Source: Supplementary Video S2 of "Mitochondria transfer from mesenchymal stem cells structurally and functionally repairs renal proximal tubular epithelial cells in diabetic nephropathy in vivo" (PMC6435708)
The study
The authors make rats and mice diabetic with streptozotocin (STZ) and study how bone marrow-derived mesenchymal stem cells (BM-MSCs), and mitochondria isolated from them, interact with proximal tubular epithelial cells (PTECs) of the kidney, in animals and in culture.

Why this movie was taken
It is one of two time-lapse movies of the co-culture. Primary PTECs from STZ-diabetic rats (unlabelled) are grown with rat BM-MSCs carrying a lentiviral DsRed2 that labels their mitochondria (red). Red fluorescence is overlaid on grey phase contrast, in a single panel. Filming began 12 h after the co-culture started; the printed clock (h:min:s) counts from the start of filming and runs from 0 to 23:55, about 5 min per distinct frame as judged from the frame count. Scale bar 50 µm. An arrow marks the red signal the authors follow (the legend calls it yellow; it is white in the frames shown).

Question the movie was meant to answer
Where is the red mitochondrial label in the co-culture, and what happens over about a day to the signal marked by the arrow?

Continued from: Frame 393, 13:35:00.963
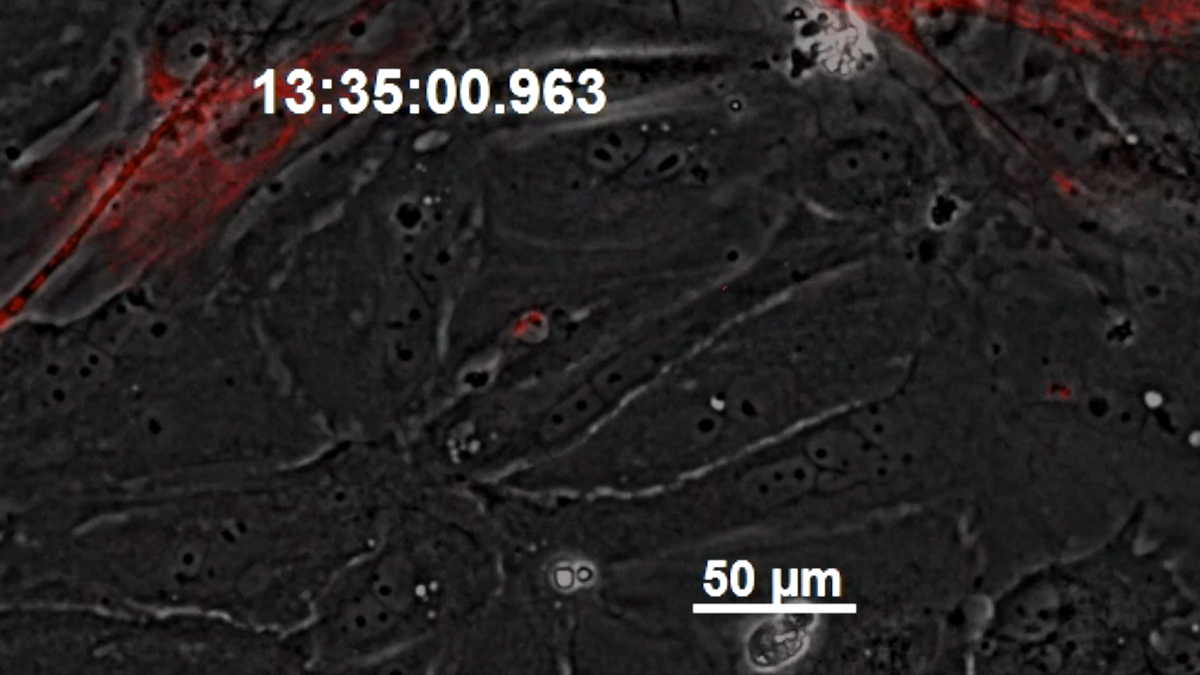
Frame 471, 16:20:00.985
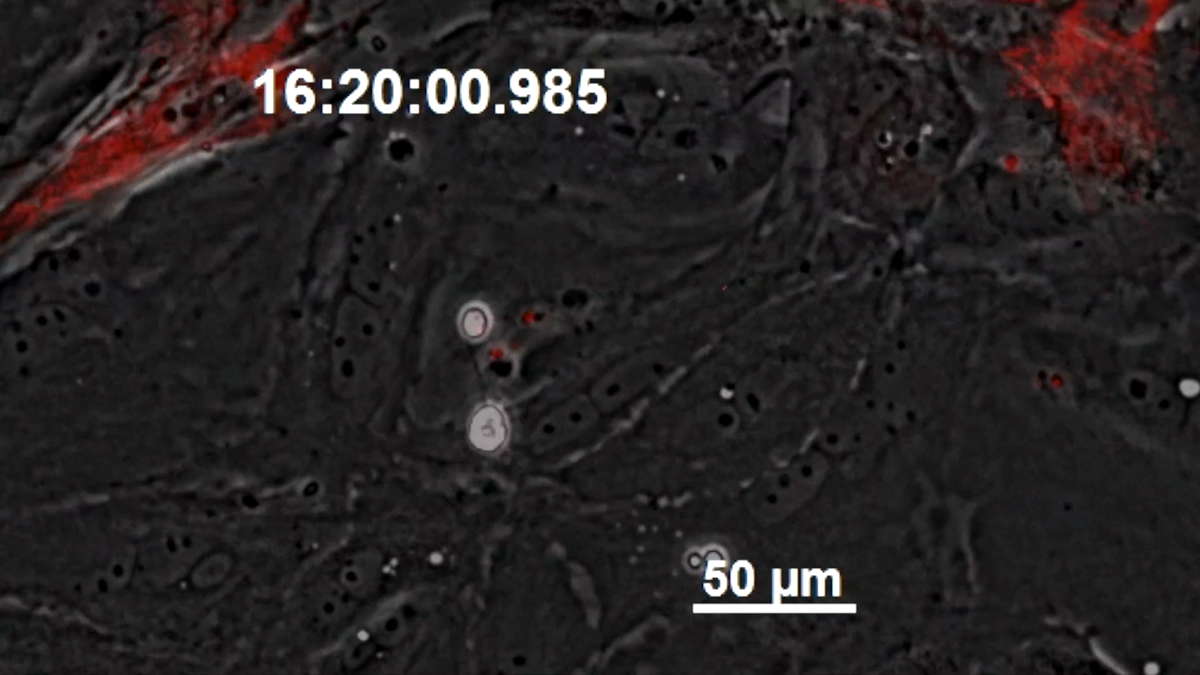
The arrowed bodies have split apart within their host. They keep to a short row about 8–9 µm long until 15:50; by 16:20 one stays put beside its own small dark granule while the other lies about 15 µm away, against a larger dark, halo-edged vacuole that had been approaching. The pale compartment they shared is no longer distinct. Because each body keeps company with a vesicle-like structure, the endolysosomal reading still stands. Motor-driven transport would explain the move, but moves lysosomes as well as mitochondria. Two rounded bodies seen beside them only at 16:20 are probably floating cells or debris that settled there.

The broad stem cell draws in its free margin by some 20–25 µm, mostly after 14:30, and becomes a thick spindle. A labelled tag at 15:00 is withdrawn without leaving obvious DsRed2 in the tubule cells; its brighter signal probably reflects compaction.

On the far side, a stem cell spreads back into view. The knob shifts about 18 µm and now appears detached. A nearby granular cell carries faint, diffuse signal: possibly weak DsRed2 expression, acquired label or autofluorescence. The older fragment persists as a compact dot.

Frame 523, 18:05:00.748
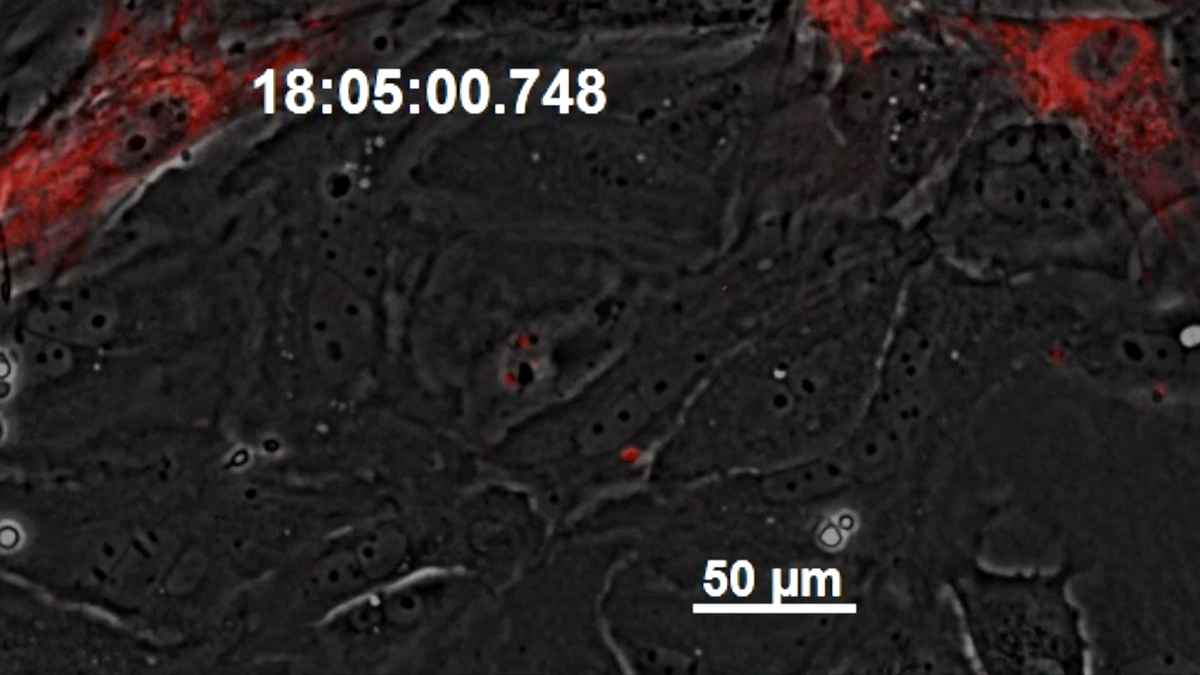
The broad stem cell reverses its contraction and crawls back over the tubule sheet. From about 16:55 it pushes a lobe containing DsRed2-positive mitochondria from its free margin, and by 18:05 that margin has advanced roughly 15 µm, up to the nuclei of unlabelled tubule cells. Its nucleus moves a similar distance as its mitochondria spread out, so the earlier spindle was temporary.

On the far side, the knob meets the spreading stem cell's edge by about 17:10 and is no longer distinct by 17:45. The stem cell probably reabsorbed or covered it, so this label apparently was not delivered to a tubule cell.

The arrowed bodies first drift a little further apart, to about 17 µm at 17:35, then close to about 13 µm by 18:05 while both stay close to the dark vacuole. This strengthens their association with the host, but not their identity as mitochondria. The rounded bodies beside them were gone by 16:40, so they had not settled firmly. A bright DsRed2-positive body appears on a nearby cell border only at 18:05, probably drifting debris unless it persists.

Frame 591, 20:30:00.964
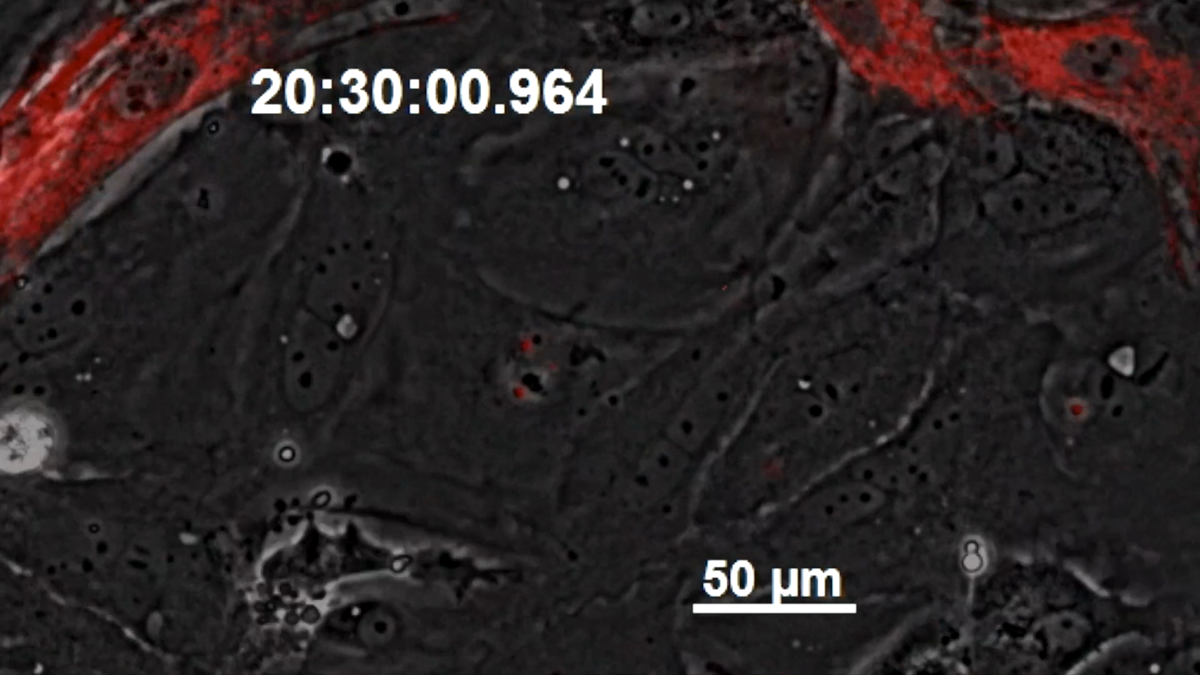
The broad stem cell gives up the lobe it had pushed over the tubule sheet. Faint DsRed2 lingers beside the unlabelled nuclei until about 19:40, then is gone by 20:05, leaving a straight, ruffled margin and denser mitochondria. That label was therefore withdrawn, not donated. On the far side, two stem cells come together, and one draws out a narrow labelled arm along the sheet.

The arrowed bodies remain 12–16 µm apart, flanking the same dark vacuole, even as a neighbouring cell's edge advances roughly 15–20 µm toward them. Such stability suggests they are held in the host's cytoplasm, perhaps around the vacuole, which modestly supports the endolysosomal reading without excluding mitochondria.

The older fragment moves about 18 µm, partly between 18:30 and 19:20 and again after 20:00. It ends close to the nuclei of the binucleate cell with the bright granule, which shift in a similar direction. An arc of that cell's margin now encloses it. This piece, shed from a stem cell process and followed without a break, is therefore attached to a tubule cell or already inside it, most likely the latter. The bright body of 18:05 vanished by 18:25, fitting drifting debris.

An unlabelled cell contracts sharply by 20:30, exposing dense granules; stress or early death is possible.

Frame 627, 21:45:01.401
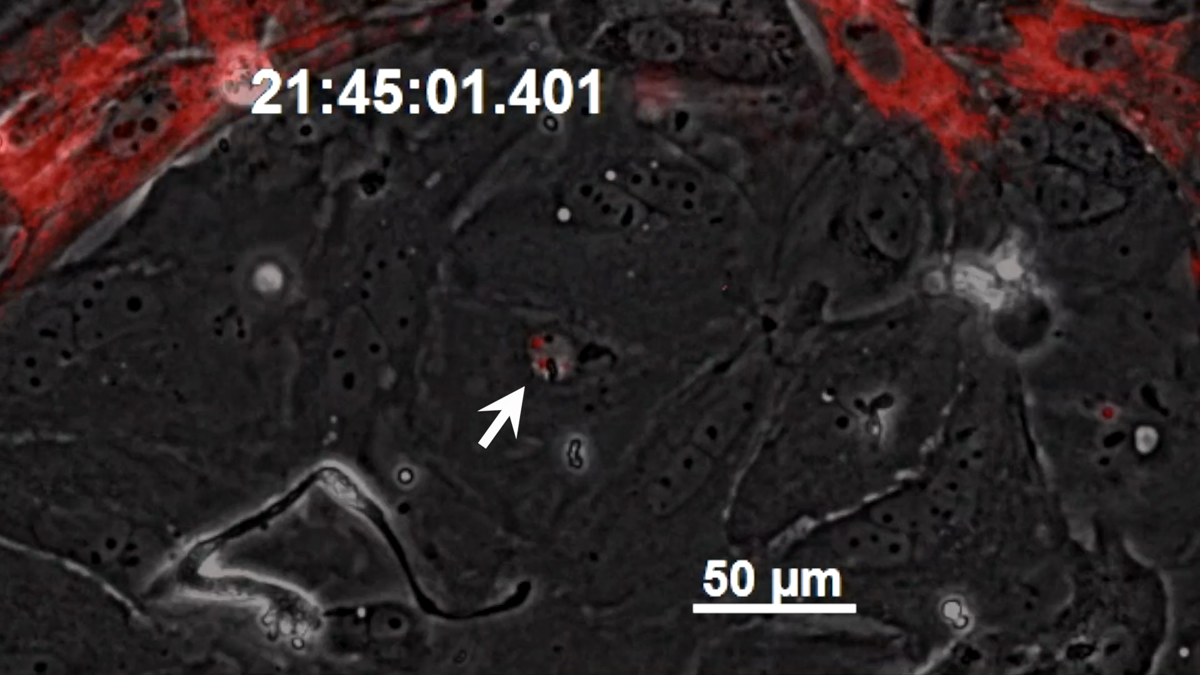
The arrowed label is gathering again inside its host. From about 20:40 the two DsRed2-positive bodies close steadily, from roughly 15 µm apart to 9 µm by 21:20 and 7 µm by 21:40, and come to sit at the rim of a small granular inclusion beside the dark vacuole. Returning to such a structure favours an endolysosomal cluster, although donated mitochondria could be lying beside it. Nothing spreads into a network.

The older fragment shifts about 9 µm in the same direction as the neighbouring pair of nuclei and stays close beside them. Moving with the nuclei further supports uptake by this binucleate cell over loose attachment to the dish.

The contracted unlabelled cell draws into a thick, halo-edged strand by 20:55, arches, and by 21:45 is kinked between long arms. It probably remains partly anchored under tension; its active reshaping makes imminent death less certain than I suggested, though granules remain at one end.

On the far side, one stem cell extends a labelled tip about 17 µm over the sheet without releasing obvious label. A bright, rounded body there appears only at 21:45, either a contracting cell or debris.

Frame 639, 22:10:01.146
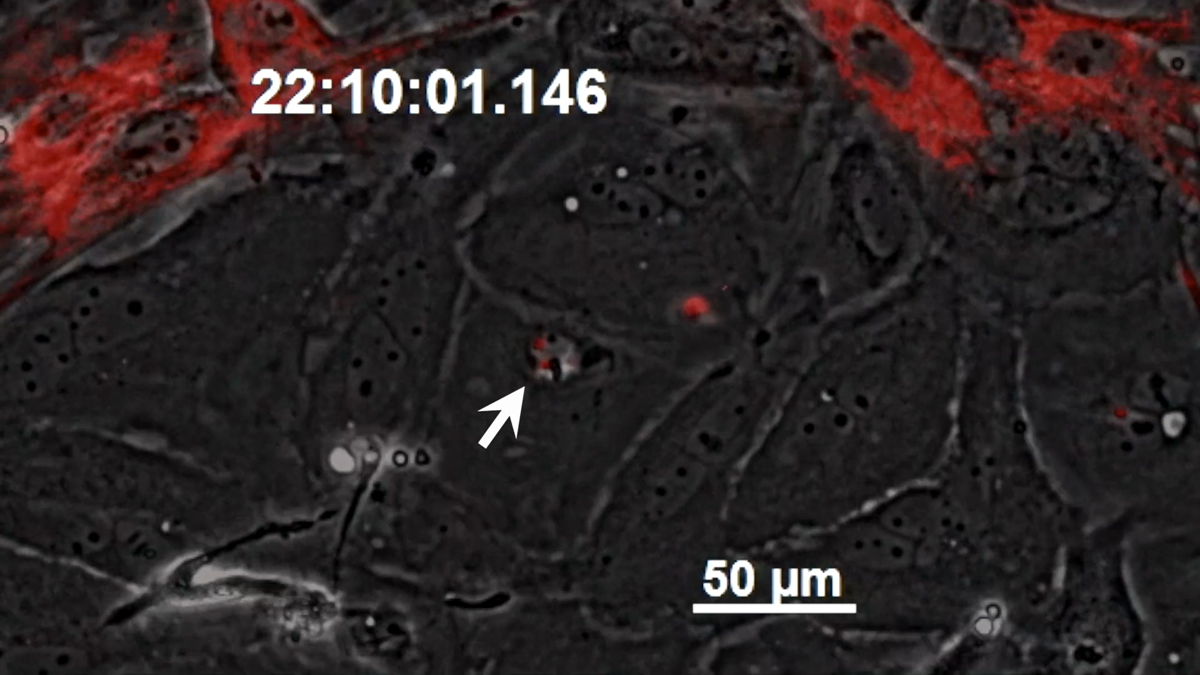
An unlabelled tubule-sheet cell is probably dying. The arched, tethered cell gathers its apex into a rounded knob by 21:55. The knob then becomes a bright, lumpy cluster, and by 22:10 only a row of small rounded bodies sits on thin strands, with a piece of its long arm lying separately. This suggests apoptotic fragmentation, so I was too quick to read its reshaping as a sign against imminent death. The bodies carry no visible DsRed2.

The arrowed label barely moves, its bodies staying at the rim of the granular inclusion beside the dark vacuole. Such retention continues to fit an endolysosomal cluster without excluding mitochondria.

The broad stem cell moves its nucleus and ruffled margin roughly 10 µm back over the sheet. Its thin leading edge stays largely free of label, as mitochondria lag behind it.

The bright rounded body on the far side vanished by 21:50, leaving intact cell borders, so it was probably debris. A DsRed2-positive body about 48 µm from the arrowed cluster appears only at 22:10 and may also be drifting.

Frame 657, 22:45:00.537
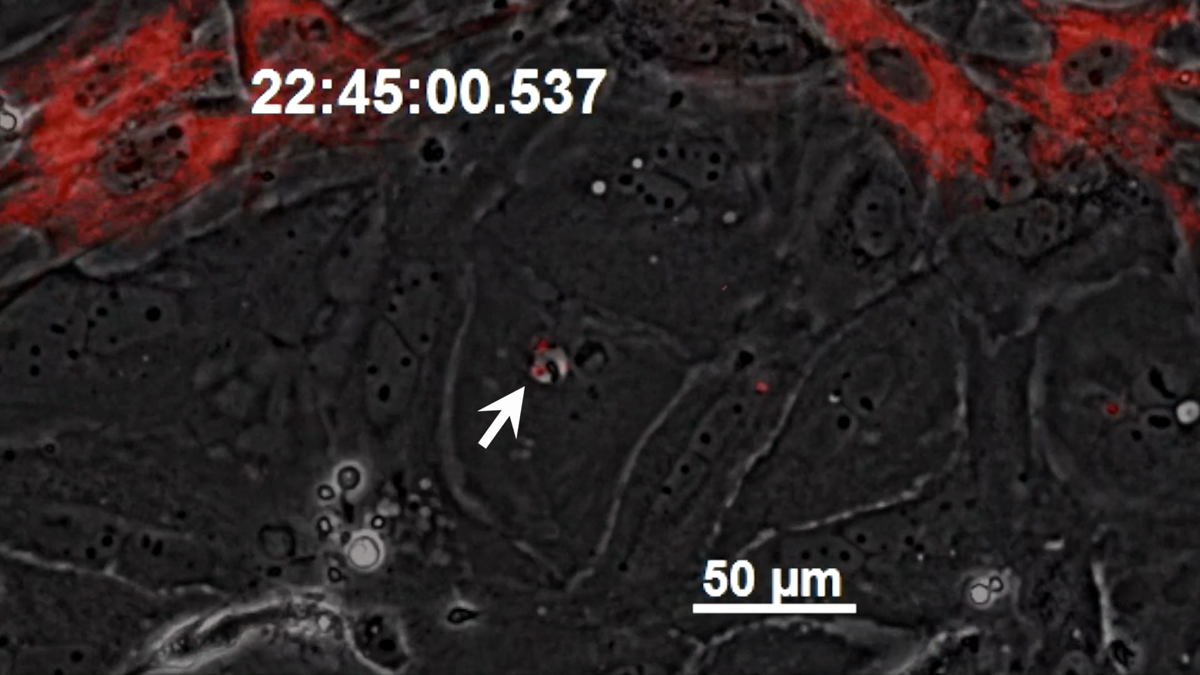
The dying tubule-sheet cell is now breaking into separate membrane-bound pieces. By 22:20 its row of bodies has dropped toward its thick, halo-edged arm. The strands that held it up then thin and are no longer distinct by 22:45, leaving one refractile sphere about 11 µm wide among smaller vesicles and dark granules. Apoptotic blebbing is probably responsible, although membrane swelling in late necrosis could look similar. The pieces carry no visible DsRed2. Such debris could be engulfed by neighbours, but no uptake is visible here.

The arrowed bodies hardly move, but by 22:45 label touches several points around the granular inclusion. Label around an inclusion this stable modestly strengthens the endolysosomal reading, without excluding mitochondria lying beside it. The fragment shed by the far-side stem cell likewise stays as a compact dot, close beside the two pale nuclei and dark nucleoli of the binucleate cell and well inside its outline.

The bright labelled body near the arrowed cluster was gone by 22:20, so it was probably drifting debris. A fainter speck over the elongated neighbour appears only at 22:45. The stem cells barely shift their margins and hand over no visible label.

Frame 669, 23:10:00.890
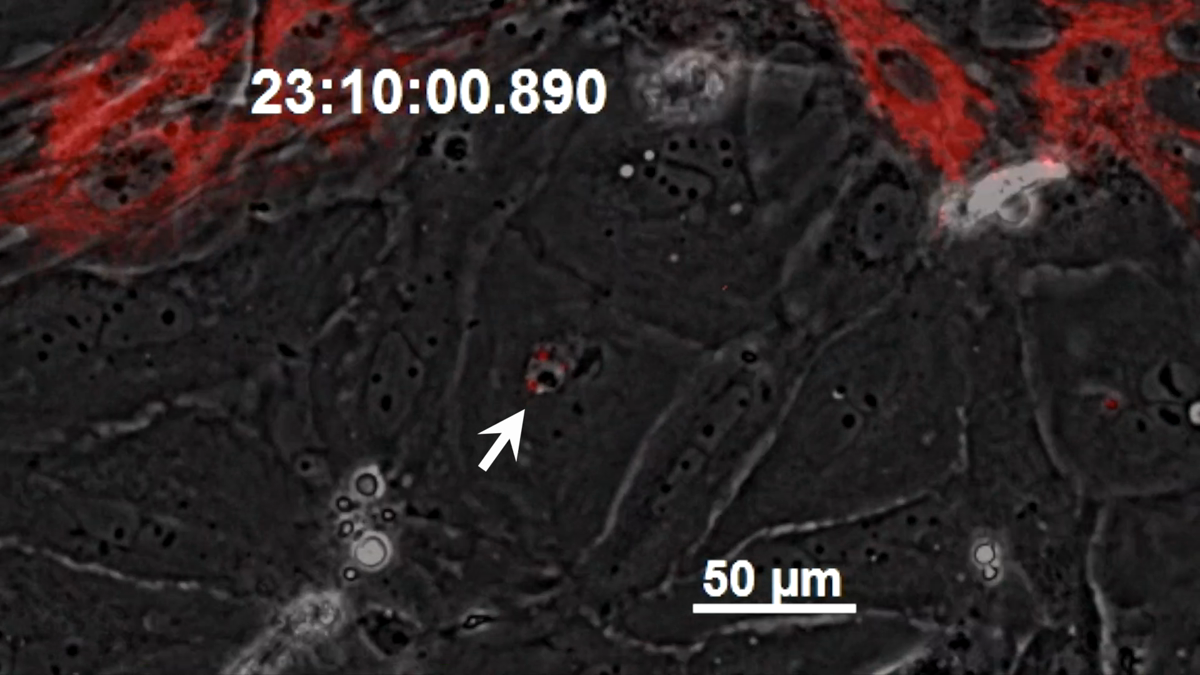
The dying process is spreading along the fragmenting tubule-sheet cell. Its thick arm keeps a smooth, halo-edged arch until about 23:05, then within five minutes becomes a short, lumpy body, probably as the cortex contracts and blebs. Nearby, smaller vesicles and granules thin out while the large sphere persists. They may have floated off; uptake by neighbours is not visible.

The arrowed label stays at the granular inclusion, with one body shifting about 5 µm along its rim as the pair eases apart to about 9 µm. It still fits an endolysosomal cluster, without excluding mitochondria alongside. In the binucleate cell, the shed fragment holds its place beside the nuclei while that cell's margin advances roughly 15 µm, suggesting it lies inside. The speck over the elongated neighbour was gone by 22:50, so it was probably transient debris.

A refractile body about 40 µm long drifts across two stem cells onto the sheet from 22:50, probably a detached cell or debris. Red at its ends may come from stem cells beneath, so it does not show transfer.

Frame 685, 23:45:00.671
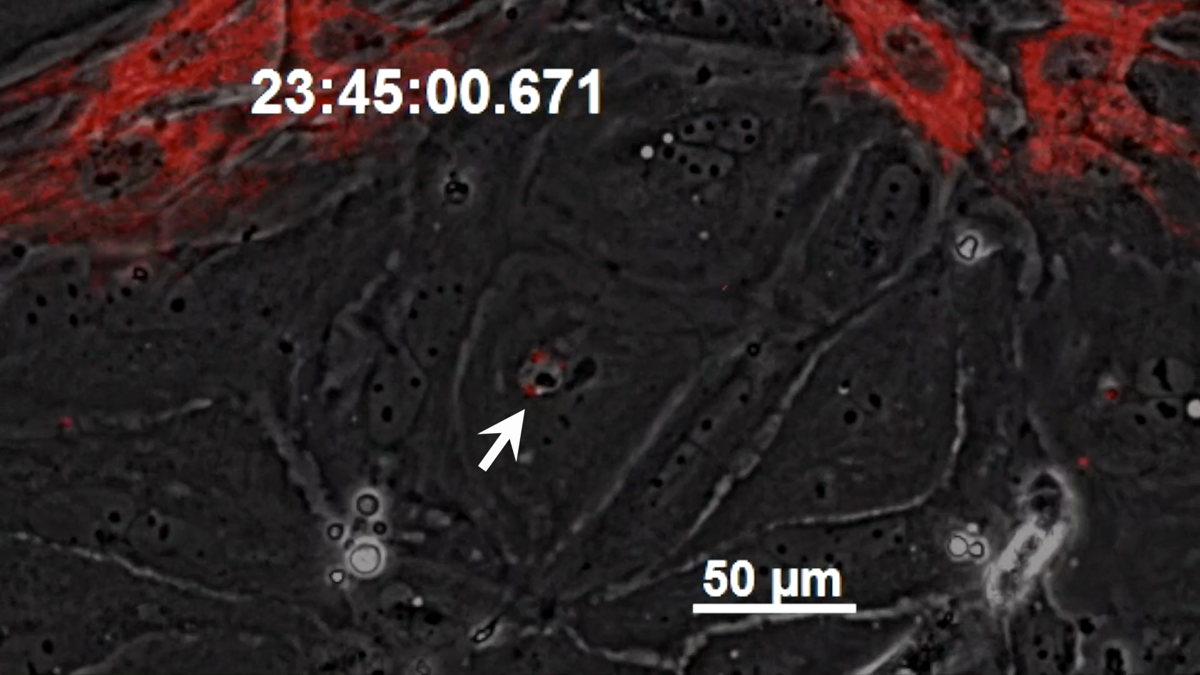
The dying tubule-sheet cell has now lost its arm. The lumpy body it became shrinks by 23:20 and is gone by 23:25, probably because its last adhesions failed and it floated off; no engulfment is visible. The vesicle cluster holds its place, so some remnants still adhere to the sheet.

One stem cell's narrow DsRed2-positive tip withdraws about 17 µm from the sheet between 23:10 and 23:45, leaving no label behind. The broad stem cell instead spreads its mitochondria forward, so that by 23:45 its faintly labelled edge reaches the nuclei of the near-side binucleate tubule cell, as its earlier lobe did before being withdrawn. The withdrawing tip stayed put as the refractile body moved off, supporting the view that red at the body's near end came from the stem cell beneath. The body then drifts roughly 100 µm across the sheet, fastest after 23:25, showing no label of its own, as loose debris would.

The arrowed label remains in place around its granular inclusion, and the shed fragment beside the nuclei of its binucleate cell. Both look retained rather than dispersing, without separating mitochondria from endolysosomal contents. Two further specks at 23:45, one at that cell's margin, may be transient.

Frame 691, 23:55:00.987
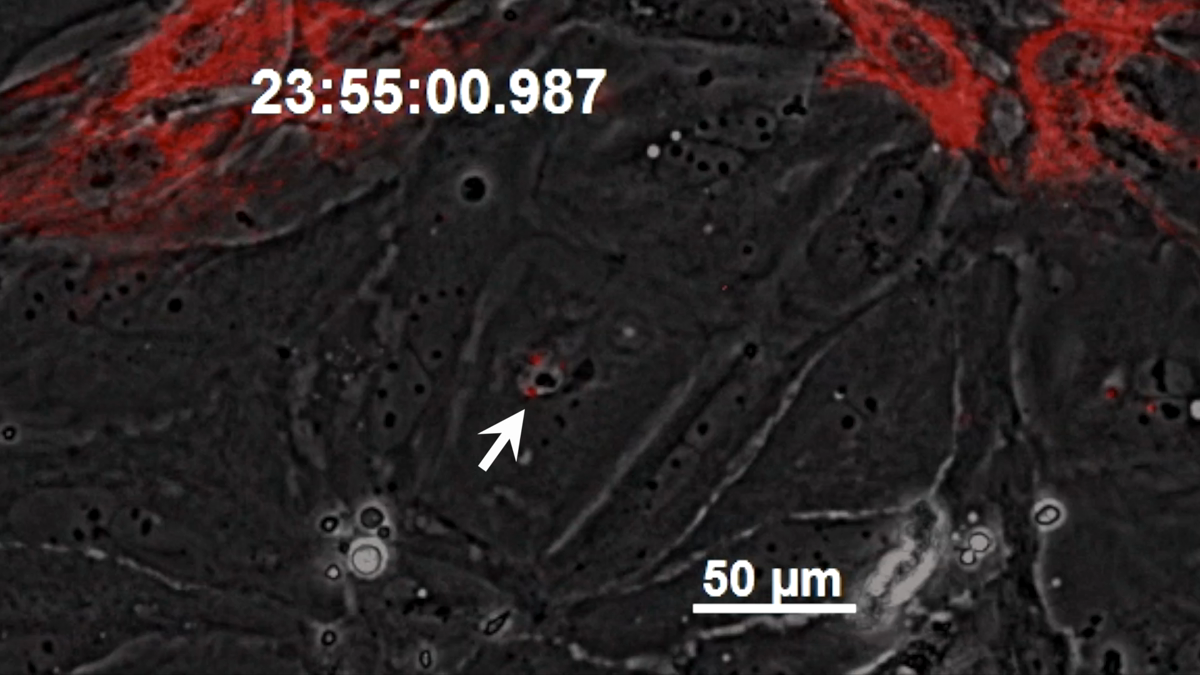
The tubule cell still holds its DsRed2-positive bodies at the end of filming, roughly a day after it began. They remain around the granular inclusion beside the dark vacuole, about 10 µm apart, having moved within the cell, separated and regrouped over the day without forming a network and with only about a fifth of their summed signal lost. I read this as label retained inside the host, most likely in an endolysosomal cluster, though donated mitochondria remain possible. The companion movie traces these bodies to beads left when a stem cell process broke; the moment of uptake was not resolved, and a lysosomal or mitochondrial marker would be needed to decide their state.

In the binucleate cell, the shed fragment holds its place about 17 h after it was left behind. A second speck appears about 12 µm away, beside the nuclei, by 23:50 and is still there at 23:55. That is too brief to show uptake. The two specks of 23:45 are no longer at their positions by 23:50.

The refractile body sweeps roughly 65 µm, then partly back, as loose debris would. The dead cell's large sphere still adheres. The broad stem cell's faint labelled edge lies over the near-side binucleate cell without any detached label.

